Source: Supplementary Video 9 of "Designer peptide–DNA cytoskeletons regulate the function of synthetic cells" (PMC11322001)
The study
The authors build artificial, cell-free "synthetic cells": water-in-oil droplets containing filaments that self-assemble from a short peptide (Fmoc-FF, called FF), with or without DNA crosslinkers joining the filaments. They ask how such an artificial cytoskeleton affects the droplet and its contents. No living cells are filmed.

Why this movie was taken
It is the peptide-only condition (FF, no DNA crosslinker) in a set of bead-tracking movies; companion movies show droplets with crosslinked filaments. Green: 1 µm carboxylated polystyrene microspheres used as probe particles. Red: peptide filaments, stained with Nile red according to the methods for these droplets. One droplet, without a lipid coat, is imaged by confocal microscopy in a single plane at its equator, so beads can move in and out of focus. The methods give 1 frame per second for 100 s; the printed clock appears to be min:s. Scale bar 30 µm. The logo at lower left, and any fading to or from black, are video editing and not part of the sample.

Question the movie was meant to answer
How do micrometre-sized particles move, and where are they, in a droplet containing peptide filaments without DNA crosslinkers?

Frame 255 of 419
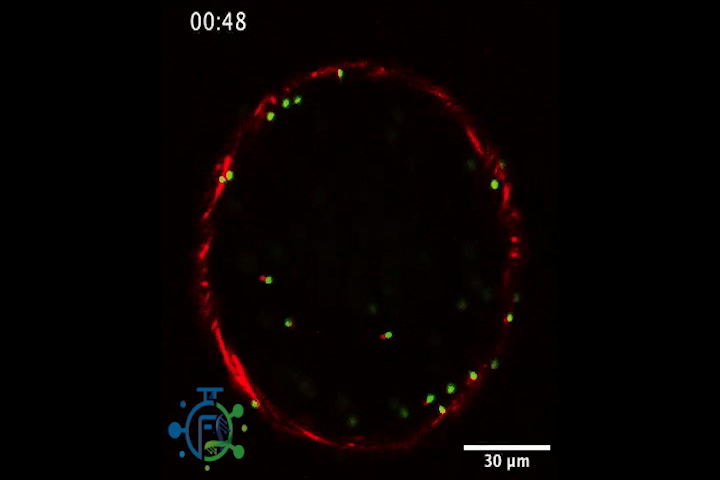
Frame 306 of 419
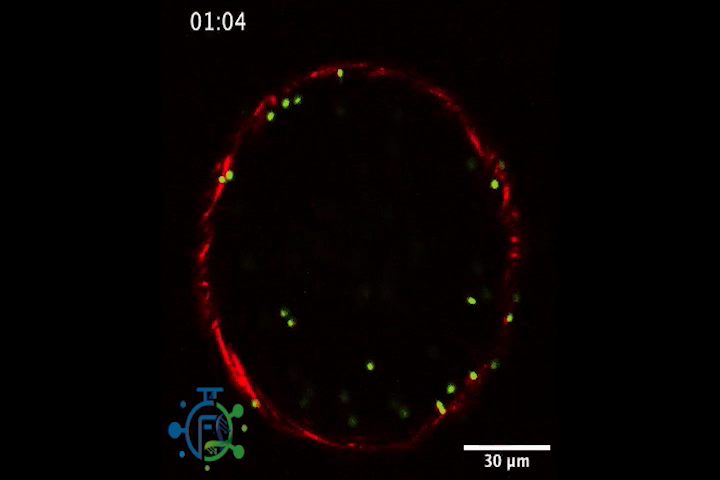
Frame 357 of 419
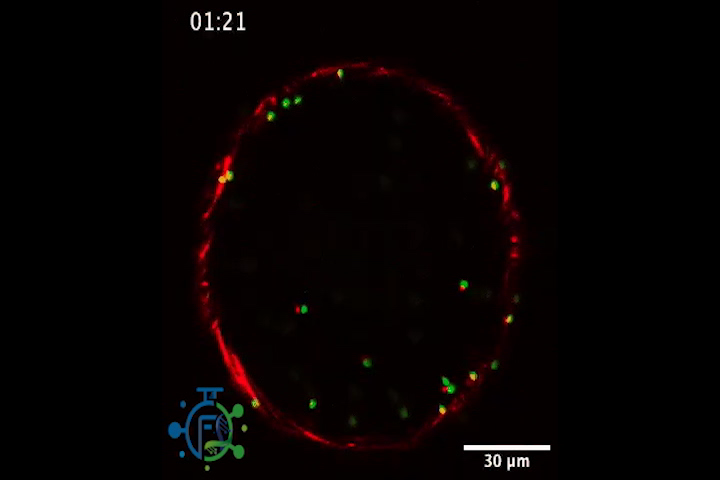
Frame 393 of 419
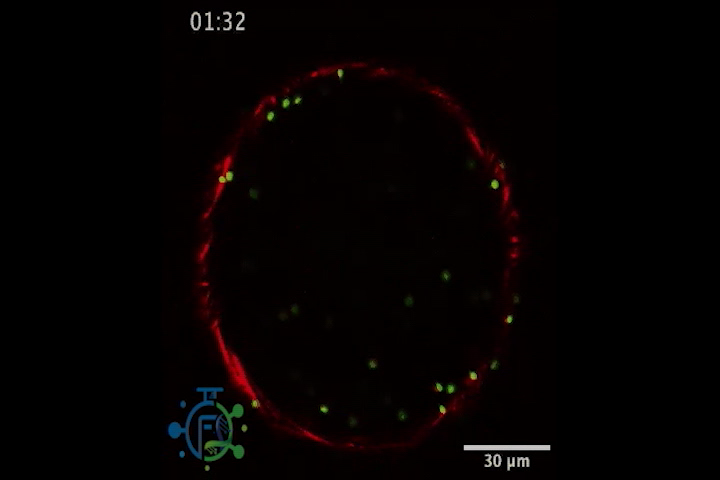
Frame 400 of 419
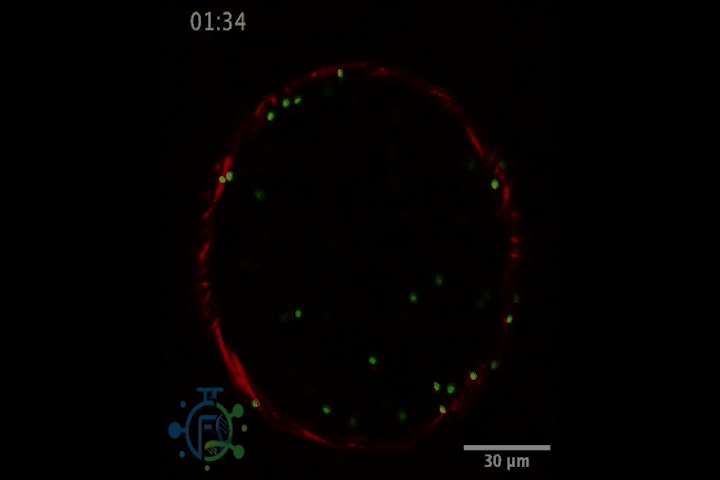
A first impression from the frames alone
A central lumen bead seems to dwell, hop and dwell again instead of diffusing freely. Frames (my reading of the contact sheets, approximate): from about 00:37 to 00:52 this bead stays within roughly 2 µm. It then moves about 9-10 µm toward the lower shell by 01:03. From 01:03 to 01:36 every sampled position falls within roughly 3.7 by 2.3 µm, although single steps of 1-3 µm continue and reverse. It also remains in or near focus for about a minute. Knowledge: at the 0.5 µm²/s in the summary, a free bead should spread about 8 µm in the plane over 33 s and about 5 µm in depth, 1 SD. Inference: the pattern resembles soft caging or tethering by fibres too faint to see, with escape between pockets. That would mean the apparently empty lumen holds a sparse network, which a pooled mean squared displacement that is linear to 16 s could hide. Chance, and a swap of bead identity between samples, remain possible.

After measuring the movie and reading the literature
Bead's dwell-and-hop path: mostly explained by chance
A bead inside an artificial cell seemed to linger, jump and linger again; second-by-second tracking shows one briefly cage-like stretch but no second cage, and random motion searched across 14 moving beads gives such a pattern often enough that hidden fibres are not established.

The question was whether one bead in the apparently empty interior of a peptide-only droplet is intermittently held by fibres too faint to see. The claim rests on one bead in one droplet. Three tests that would settle it, namely 3D tracking, a brighter peptide label and a water-only droplet, cannot be run here.

The bead is real and is one bead: neighbours are far away throughout the hop. It stays near one place from 00:37 to 00:52, shifts 9.5 µm by 01:03, then wanders in a second region. Sparse sampling made the second stay look tighter than it is: the track covers 5.5 by 4.2 µm, not 3.7 by 2.3. Its longest bright run is 16 s, so it was not in sharp focus for a minute.

Caging predicts saturating displacement and steps that reverse. Over the whole track displacement keeps rising, to 73 µm² at 30 s, and 1 s mobility is water-like in both dwells and the hop. In the second dwell steps do not reverse and a trap fits no better than chance. The dwell-hop-dwell pattern therefore lacks its second half.

The first dwell does look cage-like (nominal p<0.01), but it was chosen after inspection. Simulated free beads searched the same way give a 15 s stretch this compact in about half of the sets. The full pattern appears somewhere in about 15% of sets at the bead's own mobility, 8-56% over plausible values, although the score would catch real 0.6-1.0 µm cages nearly always. The best trap window in this track has p 0.015 alone and 0.10-0.20 across the 14 beads.

One result goes against pure chance. Trap-like windows occur at p<=0.05 in 4 of 14 mobile beads for 12-18 s windows, where chance gives 0.003-0.004, though in only 2 of 14 for 10 and 20 s. Two of the four at 18 s are dim, a third covers far too wide an area to be caged, and this bead is the only bright, compact one. The other movies give 2 of 12 (A′) and 9 of 81 (bulk FF; none of its 17 bright tracks). Bulk FF contains a visible network, so it is not a network-free control. Tracking error, focus loss, flow or weak restraint could each explain the excess; I have not separated them.

The paper reports free interior diffusion, with a pooled curve and one example path, but no test of single dwells. Known work warns of false confinement in random walks, and genuine trap hopping gives flat displacement in every trap.

Conclusion: the path is seen; a hidden network is not supported. Chance selection is the best explanation, at about 75%, and a single brief cage remains possible.

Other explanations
1. Brief soft cage or tether by unseen fibres around 00:34-00:54: about 13%. For: dwell 1, and 4 of 14 trap-like tracks. Against: dwell 2 fails the trap test, whole-track MSD unbounded, family-wise p 0.10-0.20, Rg minima not in excess (3 of 14 at p<=0.1, binomial 0.16).
2. Tracking and optics (dim beads, gaps, wrong links) plus weak local flow producing non-Brownian statistics: about 10%. For: pooled MSD grows faster than linear (19.7 at 10 s, 81 at 30 s); one bead moved 23 µm in 65 s, about 3 SD, with step correlation +0.33; two of the four flagged beads dim. Against: beads do not move together (collective ratio 1.02, 1.13), and the target is bright with no missing frames in its window.
3. Identity swap of the target: <1%.
4. Confinement in depth: about 1-2%. Long tracks near focus are common: 48-79 s for six of 14 mobile tracks here, 84-96 s for seven of 12 in A′, up to 99 s in bulk FF. Staying 68 s in an 8-12 µm slab has probability 0.02-0.14; the axial response is unmeasured.

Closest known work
Nearest: PMC11322001 (opened, source): free diffusion of interior FF beads, pooled; same system and no per-bead dwell test. PMC9320997 (opened at passages): random walks give false confinement depending on thresholds; same statistical trap, membrane molecules. PMC7326962 (opened at passages): real trap-to-trap hopping of viral particles in cytoplasm, trap width 0.06 µm, MSD almost independent of lag in each trap; here only dwell 1 resembles that, at about ten times the size. PMC7569880 (abstract only): simulated hopping in tight polymer meshes. What is left as new: only an unexplained mild excess of trap-like windows, not an established finding.

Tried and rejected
Fixed-period sampling repeated and skipped seconds; replaced by plateau detection. The immobile Am-A′m beads (28 trapped-like tracks, none mobile) show that the step measure separates stuck from moving, but are not a soft-cage control; that was simulated. A first bead-by-bead p near 0 for the target (400 simulations) was rerun with 3000 and settled at 0.015-0.017, unchanged by 0-0.1 µm noise. Shared drift rejected as the main cause. Literature searches for caging in Fmoc-FF and in filament networks found no direct match.

